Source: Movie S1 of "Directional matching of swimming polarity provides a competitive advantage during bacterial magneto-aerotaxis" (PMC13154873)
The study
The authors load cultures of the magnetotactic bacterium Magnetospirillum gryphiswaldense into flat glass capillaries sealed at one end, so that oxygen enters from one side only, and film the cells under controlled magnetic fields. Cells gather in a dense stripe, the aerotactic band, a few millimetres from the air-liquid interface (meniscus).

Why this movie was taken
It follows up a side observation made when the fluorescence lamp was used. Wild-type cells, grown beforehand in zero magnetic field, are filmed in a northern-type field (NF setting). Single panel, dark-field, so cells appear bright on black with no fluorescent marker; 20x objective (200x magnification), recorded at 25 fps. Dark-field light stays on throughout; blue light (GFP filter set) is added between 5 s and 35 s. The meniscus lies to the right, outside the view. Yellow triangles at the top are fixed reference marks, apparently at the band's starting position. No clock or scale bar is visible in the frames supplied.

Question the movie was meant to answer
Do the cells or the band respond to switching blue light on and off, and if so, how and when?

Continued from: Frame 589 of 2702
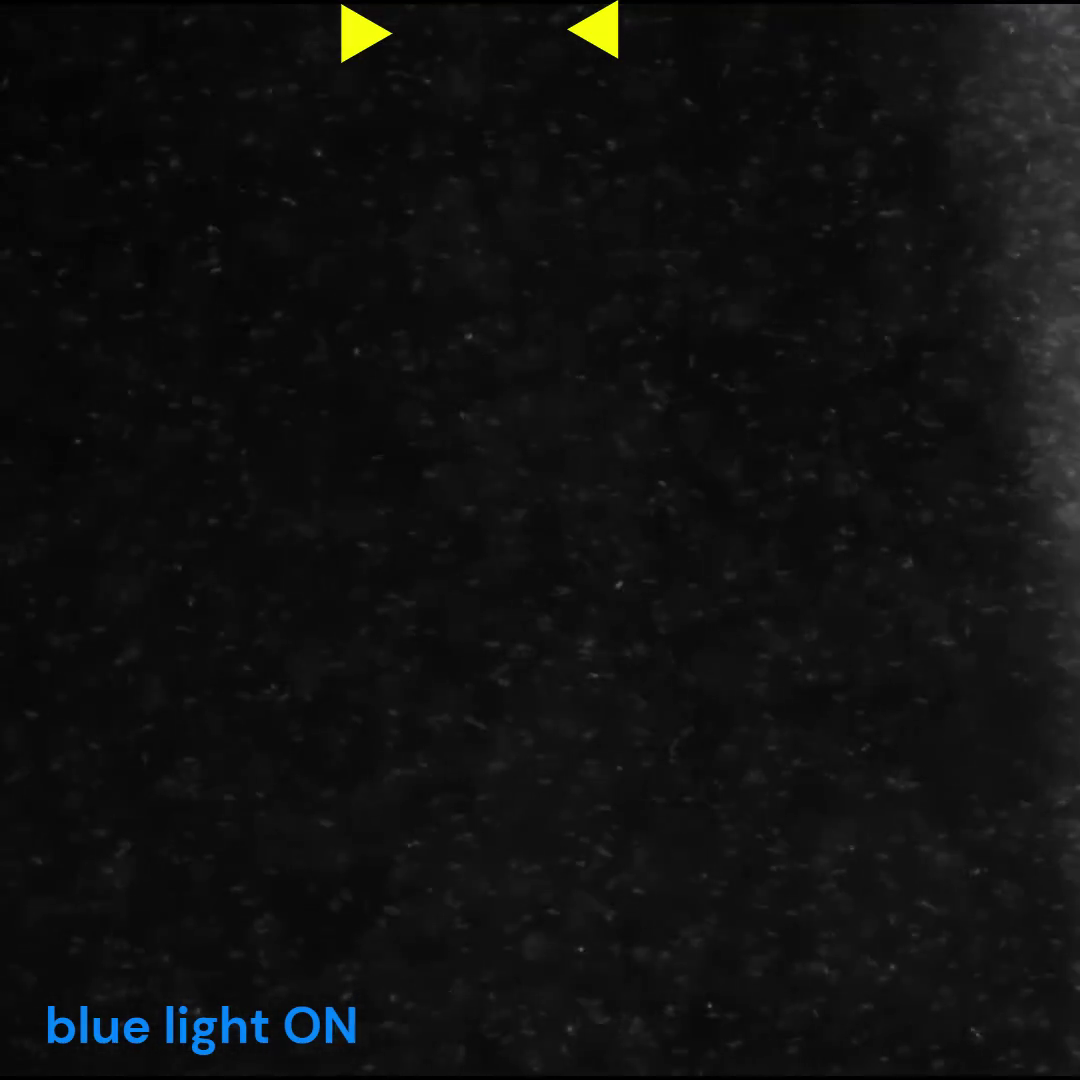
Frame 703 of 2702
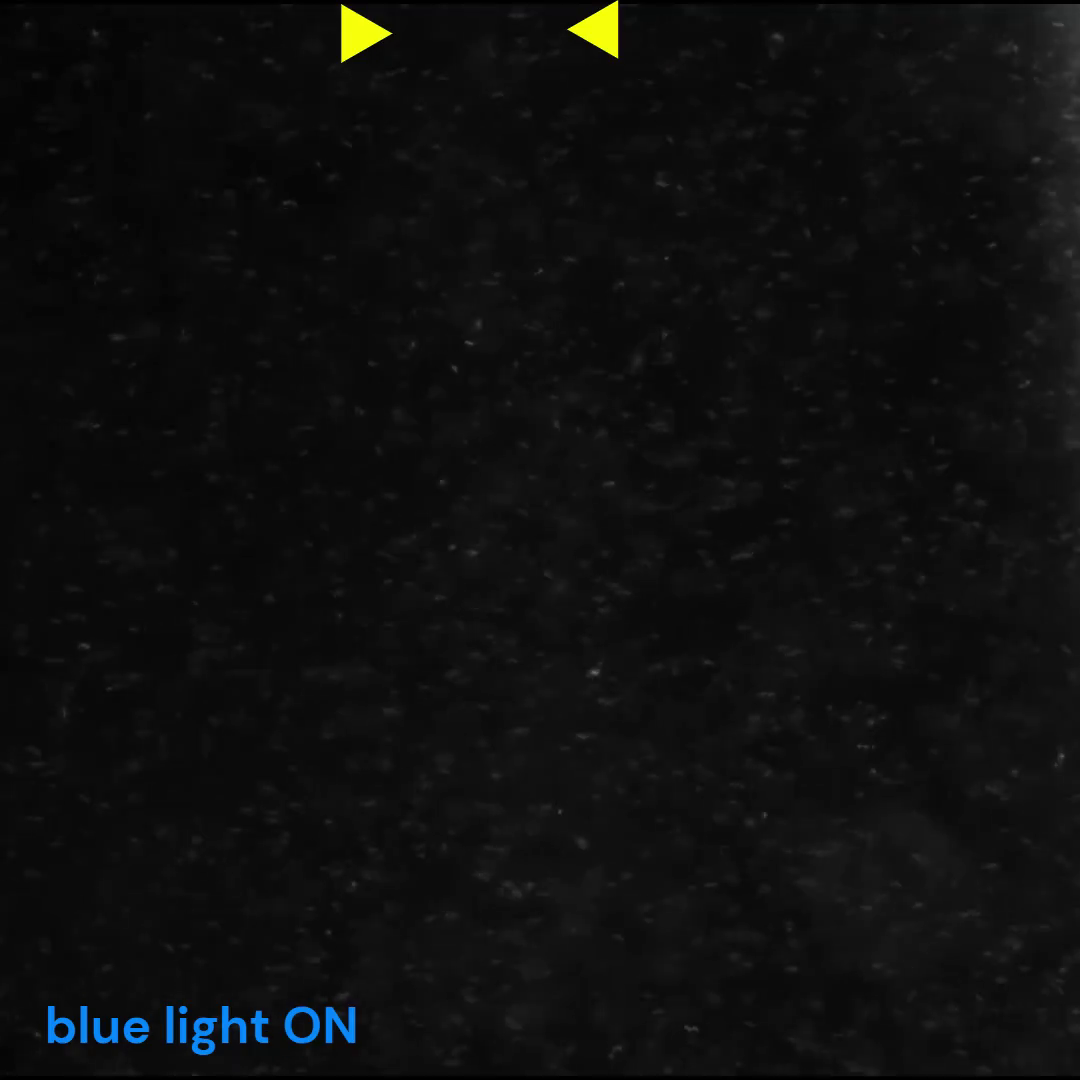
Under continuing blue light the population is still drifting toward the meniscus, about 18 seconds after the light came on, so the signal driving it has not been cancelled by adaptation. Over 3.8 seconds the upper part of the band's oxygen-poor edge creeps outward at about one cell length per second, and the middle follows the lower part out of view, leaving only a faint rear fringe. The advance remains slow and gradual, with no reversal. That fringe dims as the denser crowd leaves view, so its dimming does not show that the band is dispersing.

The cells left behind stay scattered at roughly the same density, with many still lying along the gradient as expected from magnetic alignment, and they form no new band. Probably the preferred oxygen zone is still moving outward, though an altered oxygen response and a shifting gradient remain equally possible. Switching the light off will be more informative: a prompt return would argue that the cells are not lastingly damaged.

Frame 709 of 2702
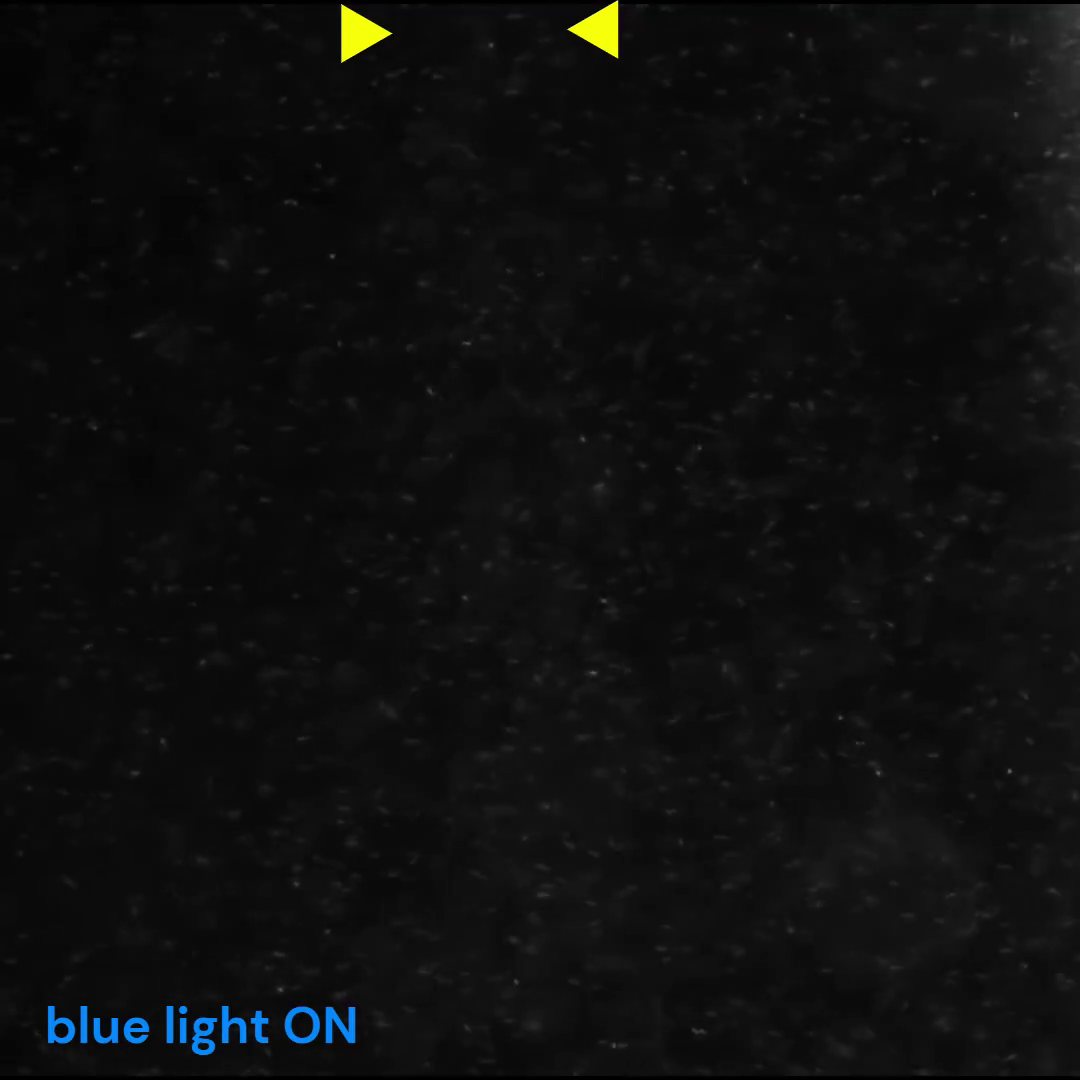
The population's position under blue light does not visibly change over this fifth of a second. Only the upper part of the band's oxygen-poor fringe remains in view, on the meniscus side, and it neither advances nor returns measurably. At the slow drift seen before, the edge should move by less than a cell length in this time, so this is not evidence that the cells have adapted or stopped.

The cells left behind are numerous and spread over the whole abandoned region, many still lying along the gradient. Brightening shows a slight, diffuse haze near the band's old position, but no sharp crowd. It could be out-of-focus cells or scattered light, so I would not call it a new band. Single cells are hard to match between these frames, so reversals, which would separate an altered oxygen response from a shifting gradient, remain unseen; taken together, though, the moving cells shift toward the meniscus.

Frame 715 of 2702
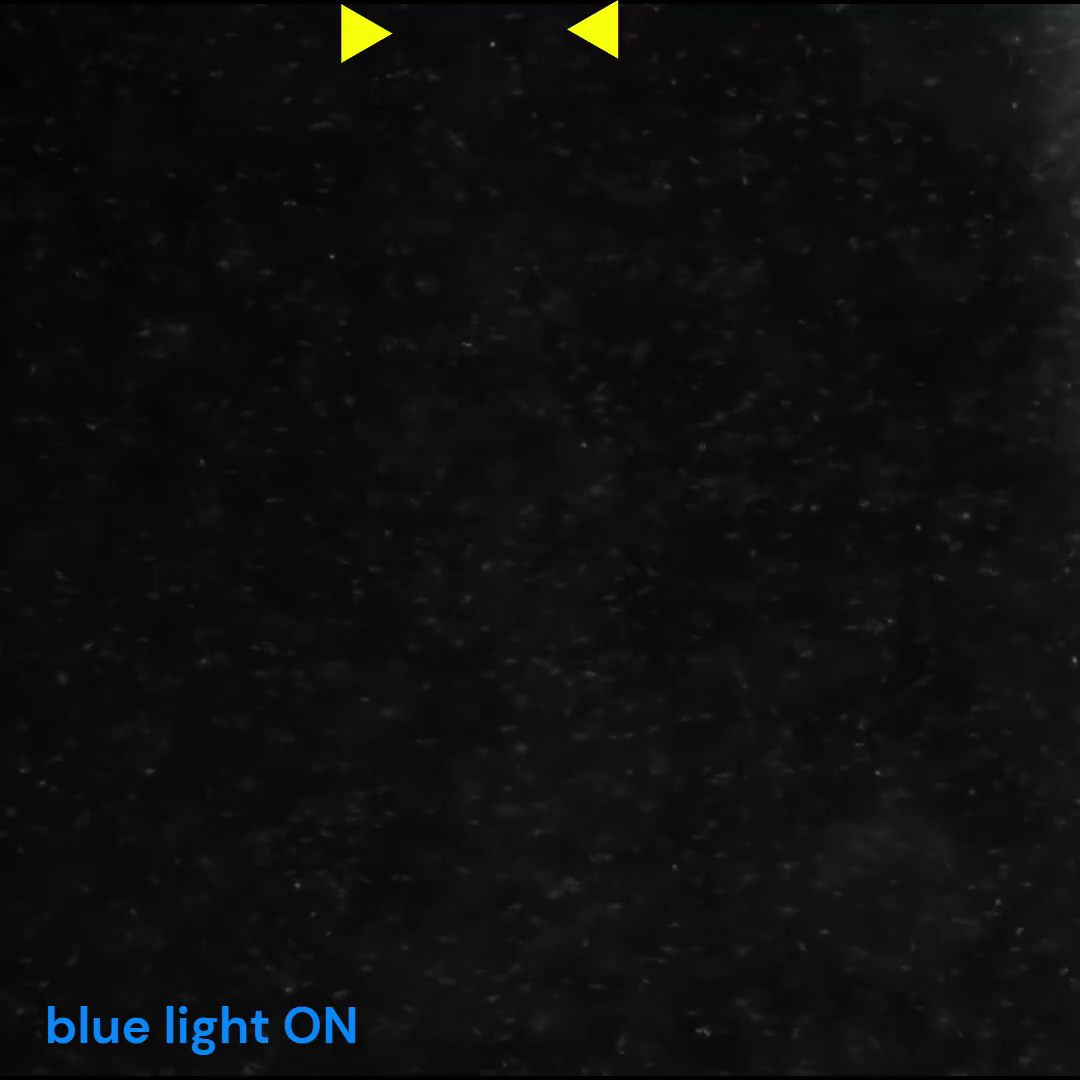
The cells left behind by the band are mostly still swimming under blue light, while the population as a whole does not measurably move over this fifth of a second. The band's oxygen-poor fringe stays at the same place on the meniscus side, as expected for so slow a drift. In the abandoned region most cells change position between the two frames, while others, some of them toward the oxygen-poor side, stay where they were. Those that keep their place are probably stuck to the glass, not motile or briefly paused. Brownian motion would carry a cell well under its own length in this time, so the wider reshuffling points to flagellar swimming.

This weakens the idea that these cells stayed behind because light paralysed them. As a group the moving cells head toward the meniscus, with little movement the other way, so they are probably climbing the oxygen gradient behind the band rather than swimming back and forth in place. The diffuse haze near the old band position persists without sharpening into a new band.

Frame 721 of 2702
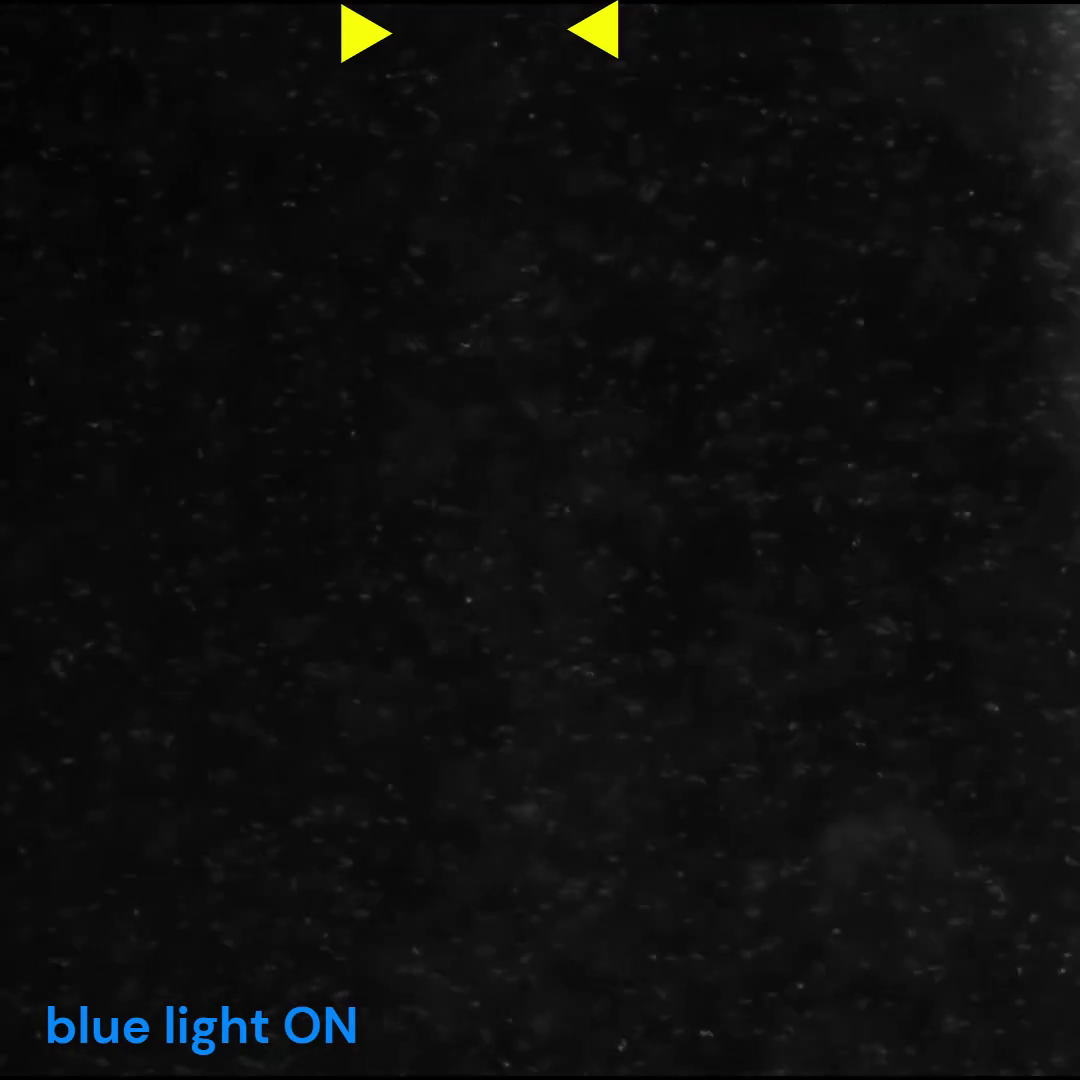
The population holds its position over this fifth of a second, with the band's oxygen-poor fringe still at the edge of view on the meniscus side. At the slow drift seen earlier, the expected shift is too small to detect, so this shows neither adaptation nor a new stopping point.

The cells left behind are still rearranging about 19 seconds into blue light: most cannot be matched to their earlier positions, while a few, between the marks and toward the oxygen-poor side, stay put and are probably attached to the glass or non-motile. This supports continued flagellar swimming in most cells, with no sign of light-induced paralysis so far. Many remain lined up along the gradient, as expected from passive magnetic alignment. Their density does not visibly change although their net movement is toward the meniscus, so cells leaving on that side are probably replaced by others arriving from deeper in the oxygen-poor region. No new band forms.

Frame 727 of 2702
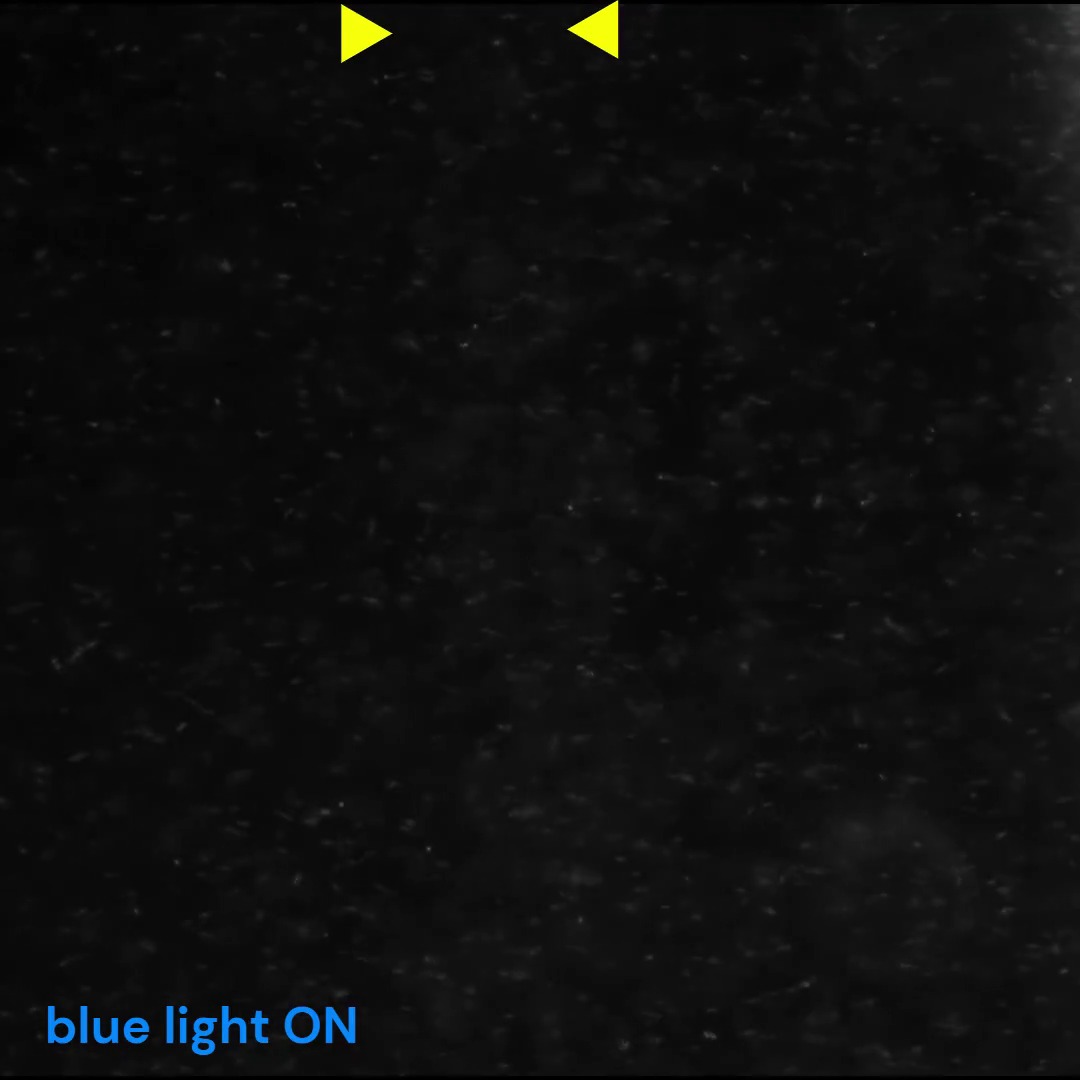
The cells left behind are still swimming under blue light, while the population shows no measurable shift over this fifth of a second. The band's oxygen-poor fringe stays on the meniscus side near the upper edge, as expected for a drift of about one cell length per second or less.

In the abandoned region most cells cannot be followed from one moment to the next. A few keep their places, including a close pair just beyond the band's old position and a small cluster far on the oxygen-poor side, and these are probably stuck to the glass or non-motile. In other work this species swims at about 16 µm per second in the oxygen-free zone (PMC4077765), enough to cross about one cell length in this time, so free swimming would explain the reshuffling. The net direction is still toward the meniscus. Cell density looks unchanged and no new band forms, so these frames show neither adaptation nor a return, and single reversals remain unresolved.

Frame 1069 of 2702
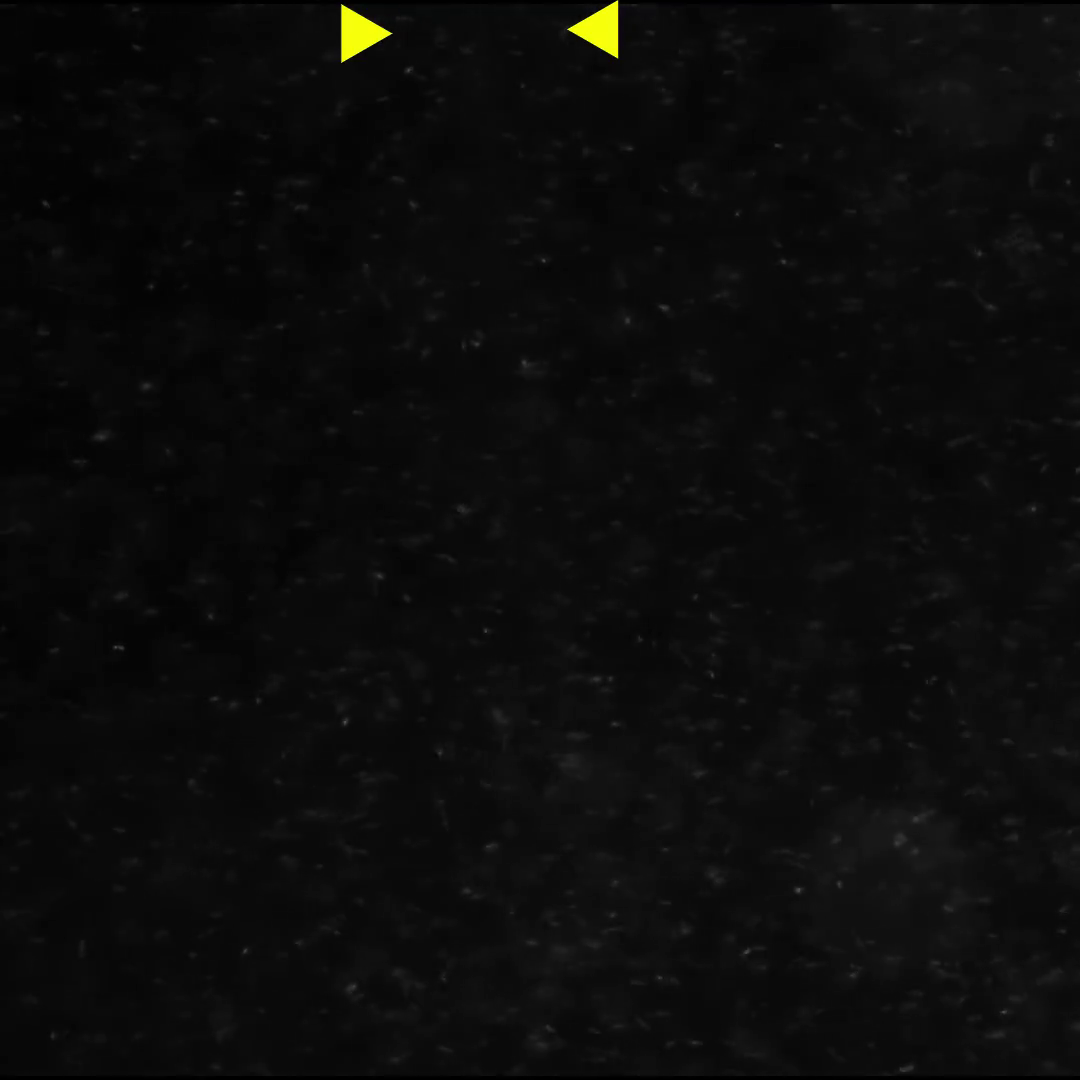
The band carries on toward the meniscus until its last oxygen-poor fringe leaves view, about four seconds into this interval and some 23 seconds after blue light came on. Up to that point its cells show no visible adaptation. The fringe does not come back during the remaining seven seconds of light, but with the band hidden these frames cannot show whether it kept going, stopped or began to turn.

Blue light has now gone off, only a few tenths of a second ago, and no front has re-entered. That does not rule out a fast response, because the band lies an unknown distance out of view and would first have to swim back. The scattered cells show no sudden regrouping; those that move still head mainly toward the meniscus, and many lie along the gradient, as expected from magnetic alignment. The field darkens abruptly with the lamp, so that part of the dimming says nothing about where cells have gone.

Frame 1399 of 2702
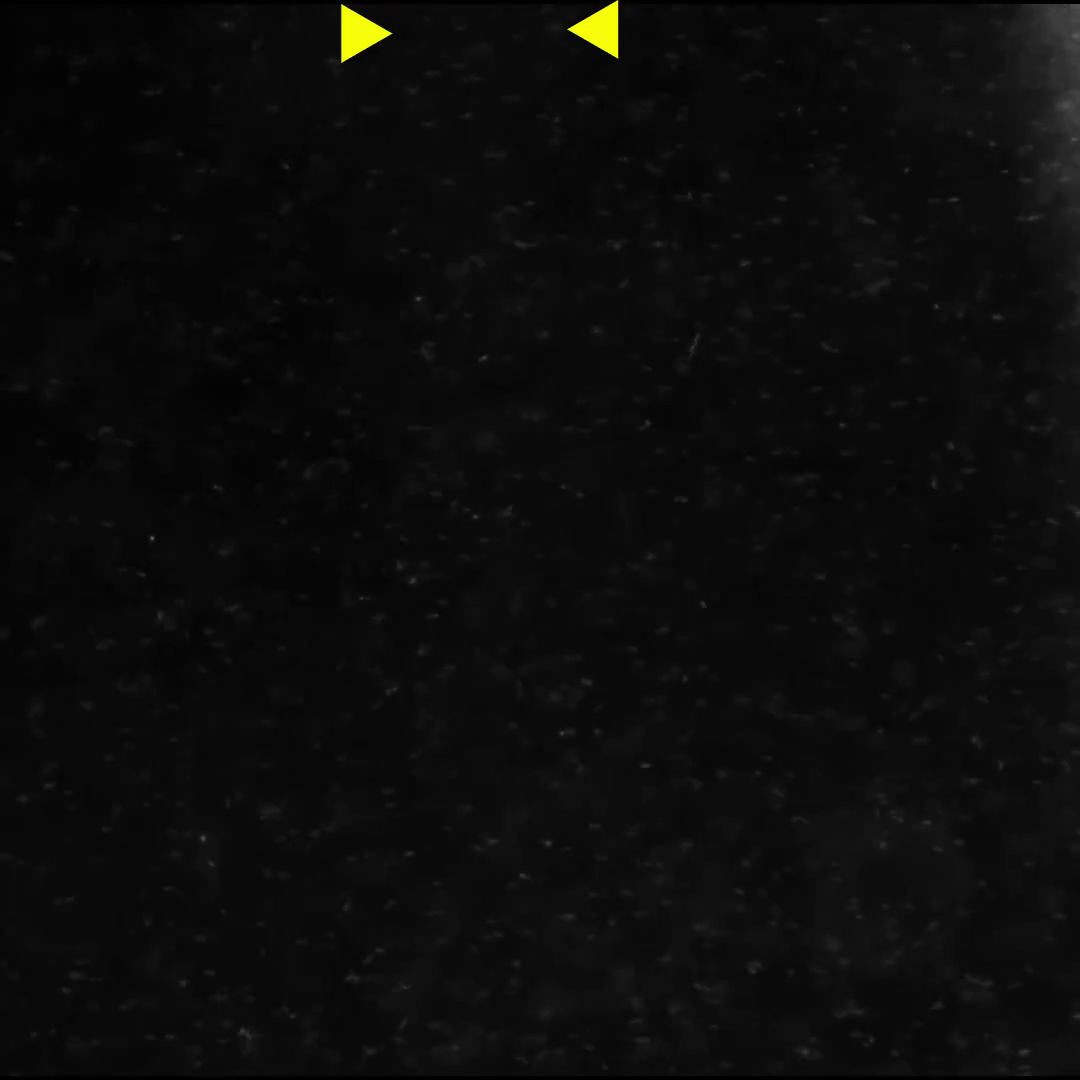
The population is coming back: with blue light off, the band's oxygen-poor edge re-enters from the meniscus side, so whatever drove the cells outward is at least partly reversible. The first trace appears roughly six seconds after switch-off, then a bright margin creeps inward and lengthens. It enters at the upper end, where the band was last to leave. The delay includes an unseen swim back, so it does not measure how quickly the cells respond.

The return is much slower than the initial outward surge, suggesting net drift toward a shifting oxygen optimum rather than straight runs. Probably the cells' oxygen response is recovering, or respiration is rebuilding the earlier gradient. The margin is brighter and sharper than the faint fringe that left, so the crowd may have compacted again, although its other edge remains hidden.

A lasting loss of motility or oxygen sensing in most band cells now looks unlikely. The scattered cells stay dispersed and mostly aligned along the gradient, forming no separate band.

